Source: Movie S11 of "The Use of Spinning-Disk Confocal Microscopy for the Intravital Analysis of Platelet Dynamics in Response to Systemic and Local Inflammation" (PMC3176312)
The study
The authors develop ways to label platelets inside living mice and film them by spinning-disk confocal microscopy in several tissues, with and without the bacterial product LPS.

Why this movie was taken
It films platelets together with two other cell types in the liver. An anaesthetised CD41-YFP ki/+ mouse received LPS (1 mg/kg, intravenous) 4 h before imaging; the liver was moved out onto a coverslip on an inverted microscope (20× objective). Single panel, overlay of three channels. Green: YFP+ platelets (small spots; only about 20% of platelets carry YFP in these mice) and liver autofluorescence. Red: Kupffer cells, the macrophages resident in the liver (PE anti-F4/80). Blue: neutrophils (Alexa Fluor 647 anti-Gr-1). Channels were captured one after another, so fast-moving objects can look offset between colours. Scale bar 20 µm. No clock is printed; the frame interval and total duration are not stated.

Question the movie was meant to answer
Where are platelets found relative to Kupffer cells, neutrophils and the sinusoid (small vessel) walls, and how do they behave there over time?

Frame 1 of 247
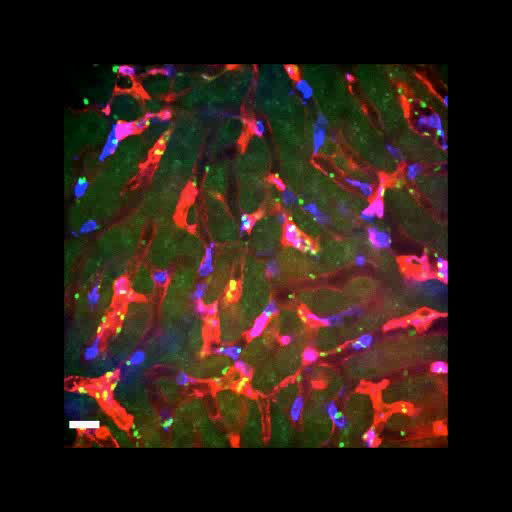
The liver carries blood through sinusoids, narrow vessels that run between plates of hepatocytes, seen here as dark channels through the dim autofluorescent tissue. Kupffer cells sit inside these channels, and their F4/80-labelled bodies branch or stretch along the lumen, where blood must brush past them. From other work, this position lets them capture bacteria and particles from slow flow, and LPS activates both them and the endothelium, drawing in neutrophils and platelets. The movie asks which of these surfaces hold platelets, and for how long.

Four hours after LPS, the sinusoids already look inflamed. Many Gr-1-positive neutrophils occupy them, several elongated to fit the vessel and many touching Kupffer cells. Where Gr-1 and F4/80 signals coincide, a neutrophil probably lies against or over a macrophage, though Kupffer cells may also have taken up antibody.

CD41-YFP platelets cluster on several Kupffer cells, while others sit on neutrophils, in ones or small groups, or lie along sinusoid walls with neither cell beside them. Because only about a fifth of platelets carry YFP, the true load is probably much heavier, and bare-looking surfaces may not be empty. One frame cannot separate firmly attached platelets from those passing; staying put in later frames would show adhesion.

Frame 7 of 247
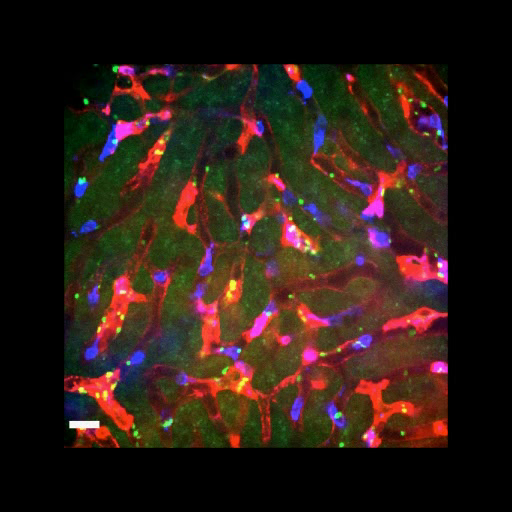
The system shows no visible change over these six frames: platelets on Kupffer cells, on neutrophils and along bare sinusoid walls all keep their places, and the neutrophils neither crawl nor change shape. Sharper detail here is only video compression clearing.

That stillness fits platelets held by adhesion, since unattached ones in flowing blood should be carried along the sinusoid. It is weak evidence, though: the frame interval is unknown, and the opening frames match so closely that they may repeat a single captured image. Stalled local flow would look similar. Longer stretches, with some platelets passing while others stay, would be needed to call these contacts firm.

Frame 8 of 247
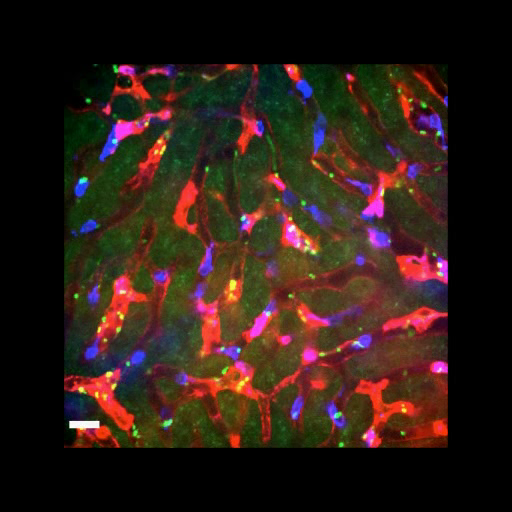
Blood is flowing through at least some of these sinusoids, carrying unattached platelets past those that stay put. In two neighbouring channels near the upper Kupffer cells, CD41-YFP signal is drawn into thin streaks over 20 µm long that follow the vessel's curve. Each is probably one platelet crossing that distance during a single exposure; a single streak cannot give its direction, nor its speed without the exposure time. A long thin platelet string is possible, but its sudden appearance favours transit.

This weakens stalled flow as the reason for the stillness, at least in these two channels. Beside the streaks, most platelets on Kupffer cells and neutrophils keep their places, which is better evidence of adhesion. Not every macrophage contact lasts, though: the one spot at the upper end of the upper-middle Kupffer cell is gone, leaving that cell visibly bare. A platelet also appears at a sinusoid bend by the tip of an elongated neutrophil, though whether it has attached or is passing is unclear. The abrupt change supports the suspicion that the opening frames repeated one image.

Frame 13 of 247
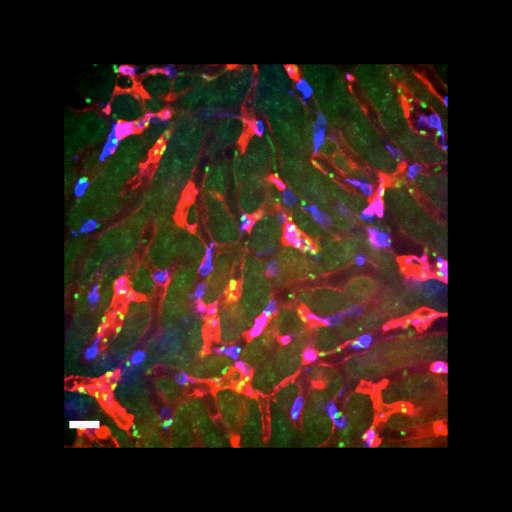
The system shows no visible change over this interval: every platelet, neutrophil and Kupffer cell keeps its place and outline, and even the two CD41-YFP streaks near the upper Kupffer cells stay the same. A platelet carried by flow could not draw an identical streak in several successive exposures, so these frames probably repeat one captured image, as the opening ones seemed to. If so, the movie has so far given only two independent looks at the liver, and this stretch adds nothing to the case for firm adhesion.

If the frames were instead separate exposures, the lasting streaks would point to stretched platelets or anchored strings along the sinusoid, and my reading of transit would be wrong. The next fresh image should decide: passing platelets will have left those channels, while an attached string should remain.

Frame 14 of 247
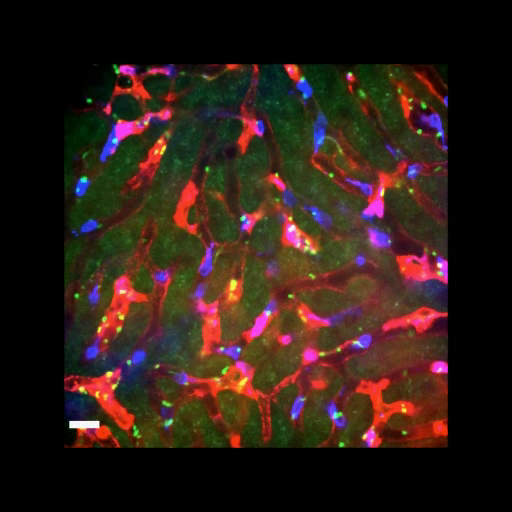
Unattached platelets are still being carried through the sinusoids while those on Kupffer cells hold, and this fresh image bears on the streaks. Both CD41-YFP streaks near the upper Kupffer cells are gone, which favours transit, although an anchored string that tore away would look the same. A new curved streak, roughly 20 µm long, arches from the elongated neutrophil into the neighbouring sinusoid, so blood probably gets past this cell rather than being blocked by it.

The platelet at the bend by that neutrophil's tip has left, so it was passing or only briefly held. Farther along, a platelet beside another neutrophil's tip has gone and one now lies over its body about 10 µm away. It may have slid or rolled there, or a different platelet may have arrived. Platelets also appear in other channels, including one at upper right.

By contrast, most Kupffer-cell clusters keep their arrangement and the neutrophils barely move, strengthening the case that macrophages retain platelets against flow, though only across three independent looks.

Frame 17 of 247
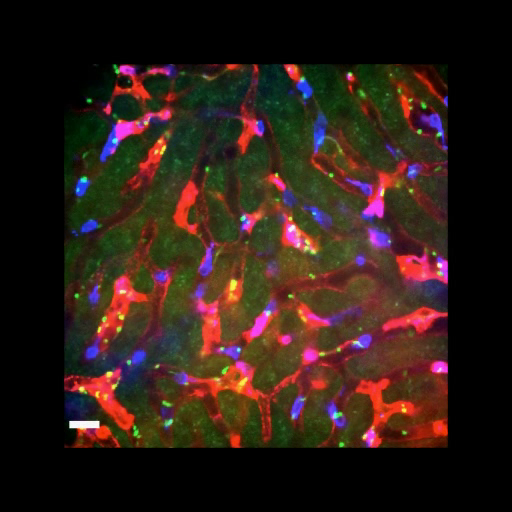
The system shows no visible change here: Kupffer cells, neutrophils and every CD41-YFP platelet keep their places, and the curved streak beside the elongated neutrophil has exactly the same shape as before. A platelet in flowing blood would not redraw that path, so this is almost certainly the same captured image held over several frames, not a pause in flow. The platelets that stay on macrophages therefore gain no further support for adhesion.

Fresh images have appeared only at frames 8 and 14. If that spacing continues, the whole movie holds roughly 40 independent looks at the liver, and how long a platelet stays attached should be counted in those.

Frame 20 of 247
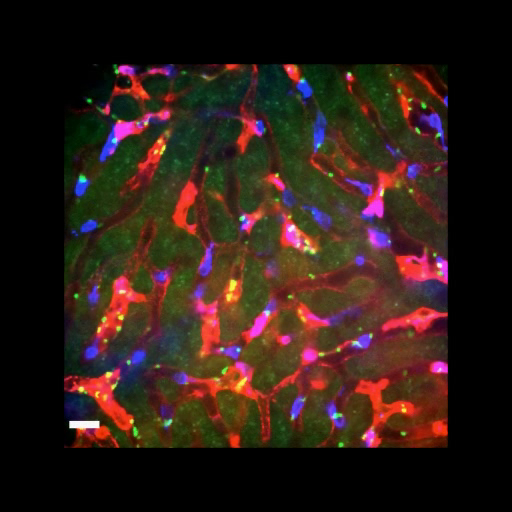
Flow keeps clearing loosely held platelets from the sinusoids while Kupffer cells keep theirs. This is a fresh image: the curved CD41-YFP streak beside the elongated neutrophil is gone, as is a short streak beside a neutrophil at the end of a lower Kupffer cell, both consistent with platelets in transit. A faint new streak in a sinusoid at lower left suggests another passing.

Neutrophils show both behaviours. On one in a lower sinusoid, the platelet signal at one end has disappeared while that at the other end remains, so contact with a neutrophil does not by itself ensure retention; the lost platelet may have detached or only been passing. The clusters on the Kupffer cells around it keep nearly the same arrangement for a further look, and a platelet has appeared at the tip of one, possibly newly caught. The neutrophils themselves barely move.

The change also fits the predicted six-frame spacing, making this the fourth independent look.

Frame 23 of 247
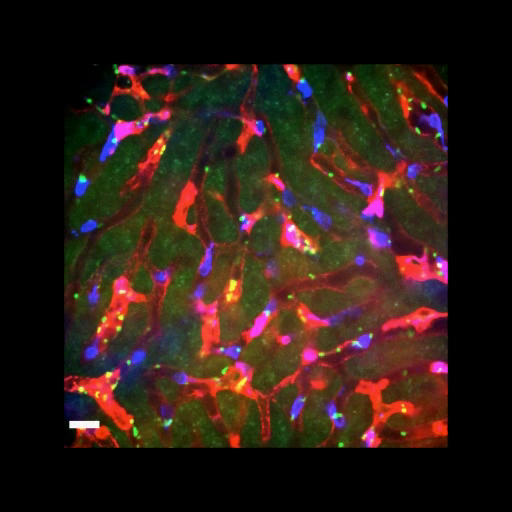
The system shows no visible change over this interval. Every CD41-YFP platelet, on macrophages, neutrophils or bare sinusoid wall, keeps its place, and no platelet enters or leaves even the open channels around the upper Kupffer cells, where flow drew streaks earlier. This is most likely the fourth image still being held, so it says nothing new about flow, and the platelets that stay put gain no support for adhesion.

The next fresh image, due around frame 26 if the six-frame spacing holds, can test whether the platelet newly seen at a Kupffer cell's tip was captured or only passing. It can also test the lone platelets on sinusoid walls: if they stay as long as those on Kupffer cells, the endothelium would also be holding platelets, and macrophages would not be the only adhesive surface.

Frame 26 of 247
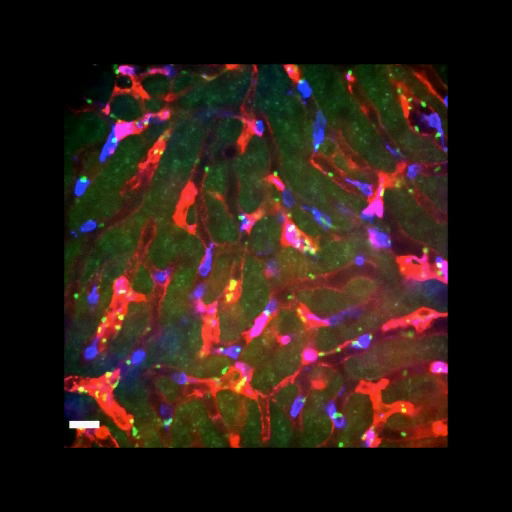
Platelets keep passing along a sinusoid that a neutrophil only partly fills, while macrophages and vessel walls both keep theirs. This fresh image is the fifth independent look. A new CD41-YFP streak about 15 µm long runs over the lower half of an elongated neutrophil near the centre and past its tip. A platelet in transit, squeezing between that cell and the endothelium, fits best, though one being stretched along the neutrophil cannot be excluded.

On a Kupffer cell at the right edge, a platelet beside the body has gone, while the faint signal at the tip of a nearby projection, about 6 µm away, is now bright. It may have shifted along the macrophage, or one may have left as another arrived.

Several lone wall platelets stay put, so Kupffer cells are probably not the only surface holding platelets. However, dim F4/80 signal lines some of these walls, so thin macrophage processes could be the real anchor.

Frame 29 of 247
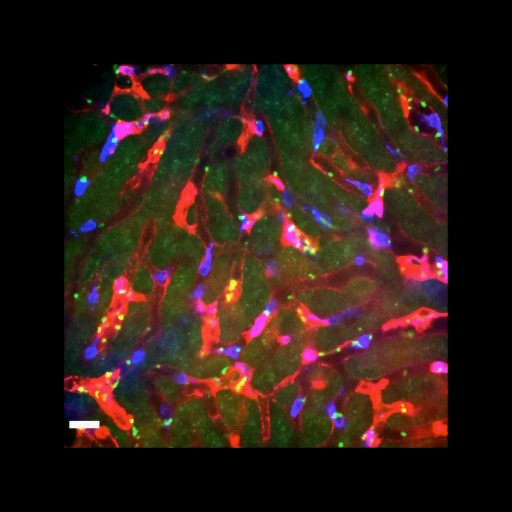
The system shows no visible change: Kupffer cells, neutrophils and all CD41-YFP platelets keep their places, and the streak along the elongated neutrophil near the centre keeps its exact shape. This is probably still the fifth captured image, so the streak's persistence does not favour a platelet stretched along the neutrophil over one in transit, and the platelets that stay put gain no support for adhesion.

The held image does show why the anchor of wall platelets is hard to name. In the sinusoid at lower right, platelets sit at intervals along a thin F4/80-positive strand between a rounded cell, positive for both F4/80 and Gr-1, and a neutrophil with platelet signal at both ends. The strand could be a slender Kupffer-cell process holding them, or weak label on the endothelium. The next fresh image, due around frame 32, should show whether the streak clears while these platelets remain.

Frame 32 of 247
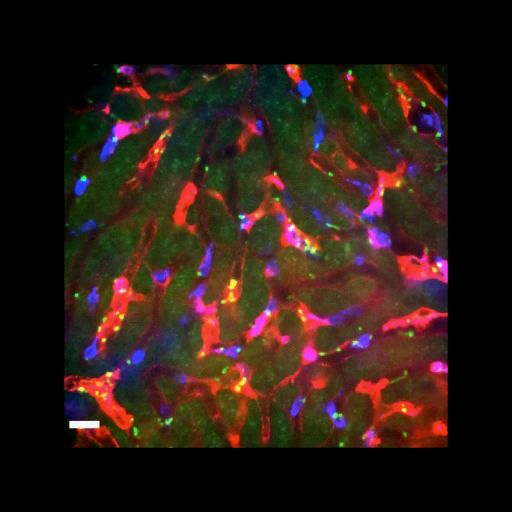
Platelets at the strand keep their hold while one at a neutrophil's tip seems to shift rather than clear. In this fresh image, the sixth independent look, platelets remain along the thin F4/80-positive strand at lower right and at both ends of the neighbouring neutrophil, strengthening the case for adhesion there without naming the anchor.

The streak along the central elongated neutrophil was expected to leave. Instead, a shorter streak, about 8 µm long, now lies at and beyond the cell's tip. My transit reading is therefore less secure: a platelet slowly dragged or tethered at the neutrophil's end would explain this, though a second passing platelet could too.

Another streak, roughly 12 µm long, now joins a lower-right Kupffer cell to a previously isolated spot, suggesting either transit or a tether. Several Gr-1 cells dim while other cells and thin macrophage processes sharpen, so the focal plane probably shifted; new spots, such as one at another neutrophil's lower end, may not be arrivals.

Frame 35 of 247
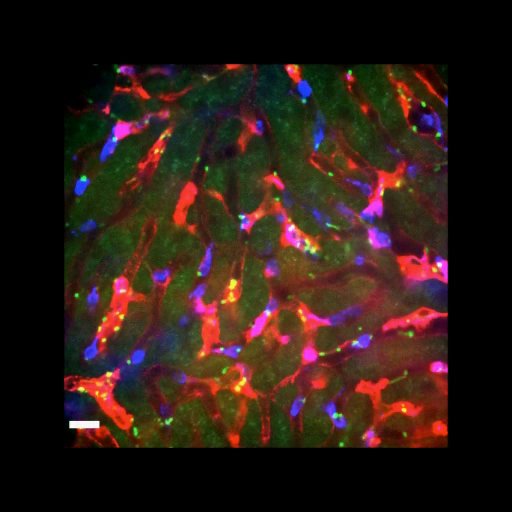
The system shows no visible change: Kupffer cells, neutrophils and all CD41-YFP platelets keep their places, and both streaks, at the central neutrophil's tip and beside the lower-right Kupffer cell, keep their exact shapes. This is probably still the sixth captured image, so it cannot separate tethered platelets from passing ones.

The held image does show that macrophages differ in platelet load. The long Kupffer cell at lower left carries about eight separate spots, while a similarly bright one in the upper middle carries none that can be seen. With only a fifth of platelets labelled, a few could go unseen on that cell, but chance alone would rarely hide a load as heavy as its neighbour's. Local flow, macrophage activation or deposited adhesive proteins might account for the difference; this movie labels none of these.

The next fresh image, due around frame 38, should test both streaks.

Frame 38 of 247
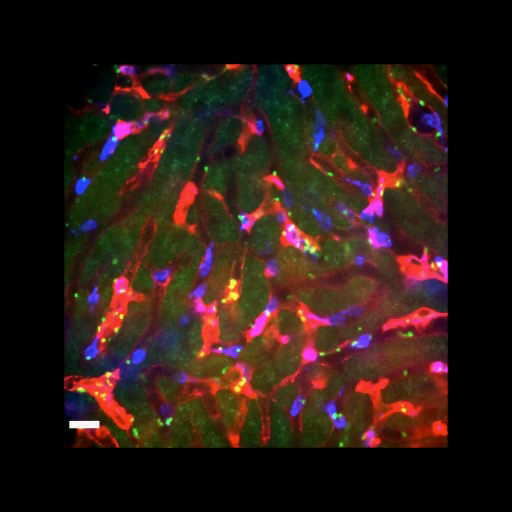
Flow has cleared both streaks, while macrophages keep most of their platelets in this fresh image, the seventh independent look. The CD41-YFP streak at the central neutrophil's tip has gone, so its two appearances were more likely separate passing platelets than one slowly dragged tether, though a tether that broke would look the same. The streak by the lower-right Kupffer cell has gone too, but the spot at its far end remains: that platelet is probably held on the wall, with the streak left by another in transit.

Platelet contact with neutrophils looks less lasting. Signal now sits at the central neutrophil's opposite end, about 13 µm from the lost streak, and on a neighbouring neutrophil, while a spot beside the lower end of another has disappeared. These could be arrivals and detachments, or small focal shifts. The platelets along the thin F4/80-positive strand stay put again, strengthening adhesion there.

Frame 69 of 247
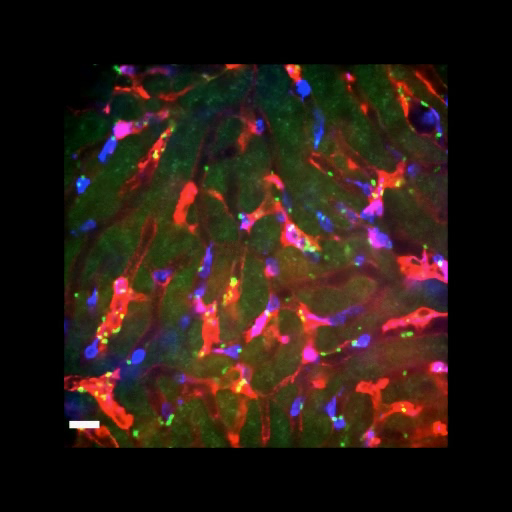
Kupffer cells keep holding platelets as groups, but the groups turn over and rearrange, so holding is not rigid. Over about five fresh images, CD41-YFP spots gather at the lower end of the heavily loaded lower-left Kupffer cell. The platelet on the adjoining neutrophil disappears early in this gathering; it could have transferred, but single platelets cannot be traced. The dense cluster on a small central macrophage briefly extends toward its neighbour, pulls back, then thins, probably through sliding and loss, though focus may contribute. My earlier wording that macrophages "keep theirs" was too static.

Neutrophils are now visibly reshaping without travelling far: one near the bottom narrows into a waist where its platelets sit, and their platelet contacts come and go. Platelets along the F4/80-positive strand and several on walls persist, strengthening adhesion there. The upper-middle Kupffer cell still carries none visible, so its difference from the loaded cell is lasting rather than momentary.

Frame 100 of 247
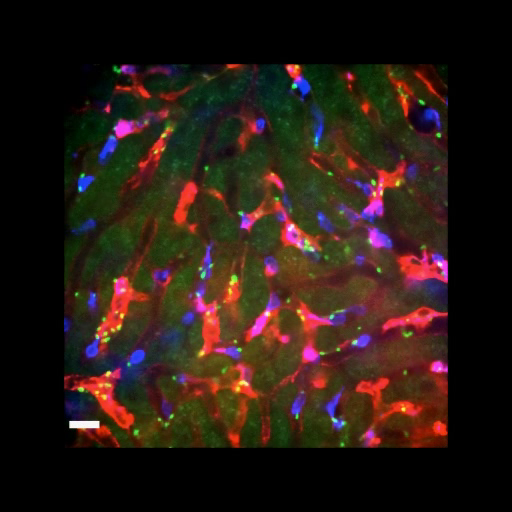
Some neutrophils hold platelets for several looks, and a few gain more, although contact with neutrophils is on average less lasting than with macrophages. Over about five fresh images, the rounded neutrophil below the heavily loaded lower-left Kupffer cell keeps CD41-YFP signal at one edge, where it shifts slightly. The neutrophil in the central-left sinusoid keeps one platelet at its edge throughout. Halfway through, an elongated group appears on the neutrophil at a central-right Kupffer cell's tip. It then lies about 10 µm nearer that macrophage and stays, probably dragged along the neutrophil.

Late in the interval, a separate group appears abruptly on the central-left neutrophil, perhaps a small aggregate arriving together, though its retention is untested. The elongated neutrophil near the centre loses most of its visible platelets, so turnover continues. Three looks later, about 80% of platelet sites on neutrophils alone are still occupied, against about 98% on macrophages.

The loaded Kupffer cell keeps its lower group, now more separated, while the upper-middle one stays visibly bare. Platelets along the F4/80-positive strand persist. Neutrophils change outline but barely travel, making them temporary platforms within the vessel; the receptors involved cannot be identified here.

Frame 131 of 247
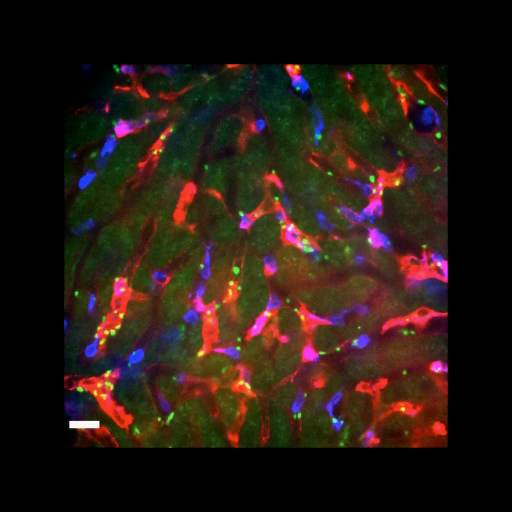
A platelet group passes from a neutrophil to a macrophage and is then lost. Over about five fresh images, assuming six-frame spacing, the CD41-YFP group on the neutrophil at the central-right Kupffer cell's tip creeps about 7 µm, reaches that tip, and is gone in the last image. Dragging by flow across two adhesive surfaces would explain this, though replacement is possible. The abrupt group on the central-left neutrophil breaks up by the first image, leaving scattered spots. Some neutrophils still hold on: the rounded one below the loaded Kupffer cell keeps platelets at its edge, and others at the bottom and upper right still carry tip platelets.

The loaded Kupffer cell keeps its lower group, and the branched one below it gains signal at its junction, perhaps by capture or by platelets sliding together. Beyond the small central macrophage, the bright spot creeps outward, then lies about 3 µm farther along in the last image, inside a narrow sinusoid outlined by dim F4/80 signal.

Beside the upper-left Kupffer cell, two neutrophils in one sinusoid draw closer as the lower one crawls about 3 µm. Brief streaks elsewhere show flow continuing, platelets along the strand persist, and the upper-middle Kupffer cell stays visibly bare.

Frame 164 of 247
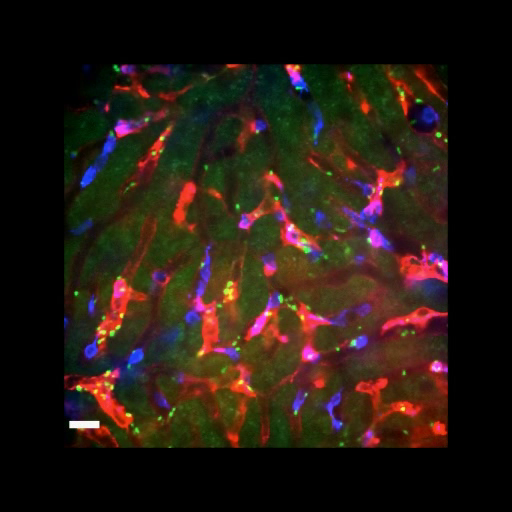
Neutrophils now shift their positions as well as their outlines. Beside the upper-left Kupffer cell, the lower of two neutrophils crawls about 3 µm more and the pair meet end to end. On the Kupffer cell at the top, the overlap of Gr-1 and F4/80 grows from about 25 to 43 µm², while the F4/80 outline hardly changes. The neutrophil there is probably moving under, over or into a fixed macrophage; one focal plane cannot say which.

Macrophages gather platelets meanwhile. At the small central macrophage, the CD41-YFP spot disappears from the narrow sinusoid beyond it, and a denser cluster forms on the body within two fresh images, by return or fresh capture. The strand's platelet beside the rounded Gr-1 and F4/80-positive cell moves about 7 µm onto that cell, probably by sliding. Late in the interval, platelets appear in the curved sinusoid between a neutrophil's tip and the next Kupffer cell, forming a chain about 15 µm long whose retention is untested.

The upper-right elongated neutrophil and one at the bottom lose their platelets. The branched Kupffer cell's junction group thins. The strand's other platelets persist, and the upper-middle Kupffer cell stays visibly bare.

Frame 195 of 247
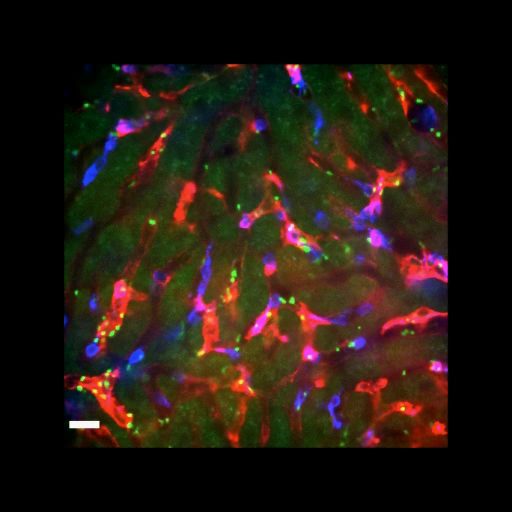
Platelets beside the small central macrophage move off its body and along the vessel, while one neutrophil's contacts prove brief. The CD41-YFP cluster leaves the body in steps, stretches into a row, and ends about 10 µm farther along, inside the narrow sinusoid that dim F4/80 signal outlines. The stepwise shift makes sliding on shifting adhesive contacts likely, though loss and replacement could look similar.

The platelet chain between the neutrophil's tip and the next Kupffer cell shrinks to two bright, compact spots. Some platelets therefore probably stayed, supporting accumulation over a passing streak; the rest may have detached or packed together. On the elongated neutrophil left of the small macrophage, platelets appear midway, remain in changing positions, then disappear, and the platelet long held at its edge fades too. A platelet also appears at the far end of the sinusoid above the loaded Kupffer cell and stays through the final images, creeping about 2 µm.

The two neutrophils that met beside the upper-left Kupffer cell now look joined, and the upper one thins to a neck. The loaded Kupffer cell retains its lower group, the neutrophil end of the strand keeps platelets, and the upper-middle macrophage remains visibly bare.

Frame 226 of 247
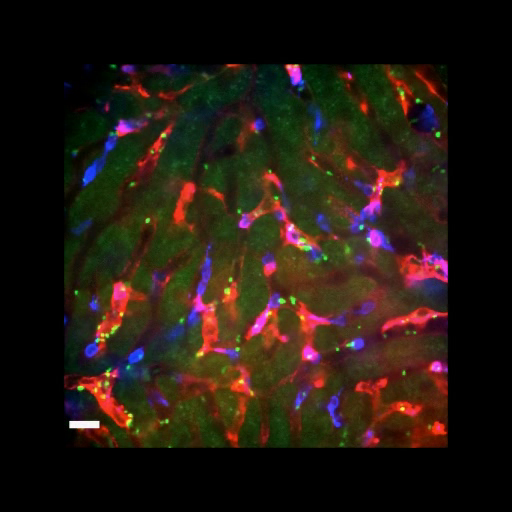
One of the two platelet spots beyond the small central macrophage is lost while the other holds, and platelets keep regrouping on macrophages. In the narrow sinusoid beside that cell, the outer bright CD41-YFP spot holds in the first image and then vanishes; the inner one stays in place through the last. Signal on the body strengthens by the end, but with no spot seen travelling between, fresh capture fits as well as a return. The loaded Kupffer cell's lower group merges and then separates without leaving.

Neutrophil contacts turn over at several sites. The small neutrophil beside the loaded cell gains a platelet at its lower end, then loses it. Bright signal appears late between the elongated neutrophil and its out-of-focus neighbour, then shrinks. At the right, a streak passes a neutrophil cluster, and a spot remains there afterward, possibly one captured platelet.

The two compact spots left from the earlier chain persist, supporting true adhesion. In the sinusoid above the loaded cell, the platelet creeps farther and fades; a bright spot then appears about 6 µm back, near where the first arrived, and creeps the same way. A second platelet following the same path is more likely than one returning. The upper-middle Kupffer cell stays visibly bare.

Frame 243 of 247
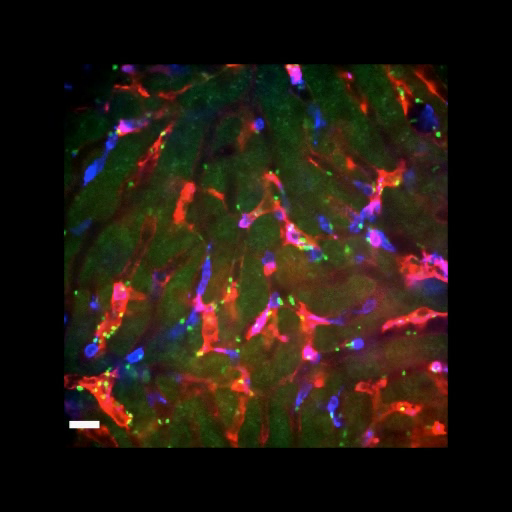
Kupffer cells and most wall sites still retain their platelets, while contacts with neutrophils form and break. Over about three fresh images, the loaded Kupffer cell's lower group spreads and regroups without leaving. On the small central macrophage, the CD41-YFP signal on the body dims and small spots appear along its edge, probably continued sliding or partial loss; the spot in the narrow sinusoid beyond it stays.

The platelet in the sinusoid above the loaded cell creeps about 3 µm more and disappears midway, so its hold was weak. It is the exception: almost all bright sites on sinusoid walls stay occupied, including a lone platelet at the far left and one above the upper-middle Kupffer cell. A curved streak crosses a lower-left neutrophil in one image only, so flow continues. Neutrophils also gain platelets: one reaches the elongated neutrophil's upper tip and stays, a second joins the spot beside its out-of-focus neighbour, and the waisted neutrophil near the bottom regains one in the last image. A spot on another lower neutrophil fades.

The upper-middle Kupffer cell carries one spot at its upper end in a single image, then looks bare, so platelets may reach it without being held. The two compact spots left from the earlier chain and the platelets at the strand's neutrophil end persist.

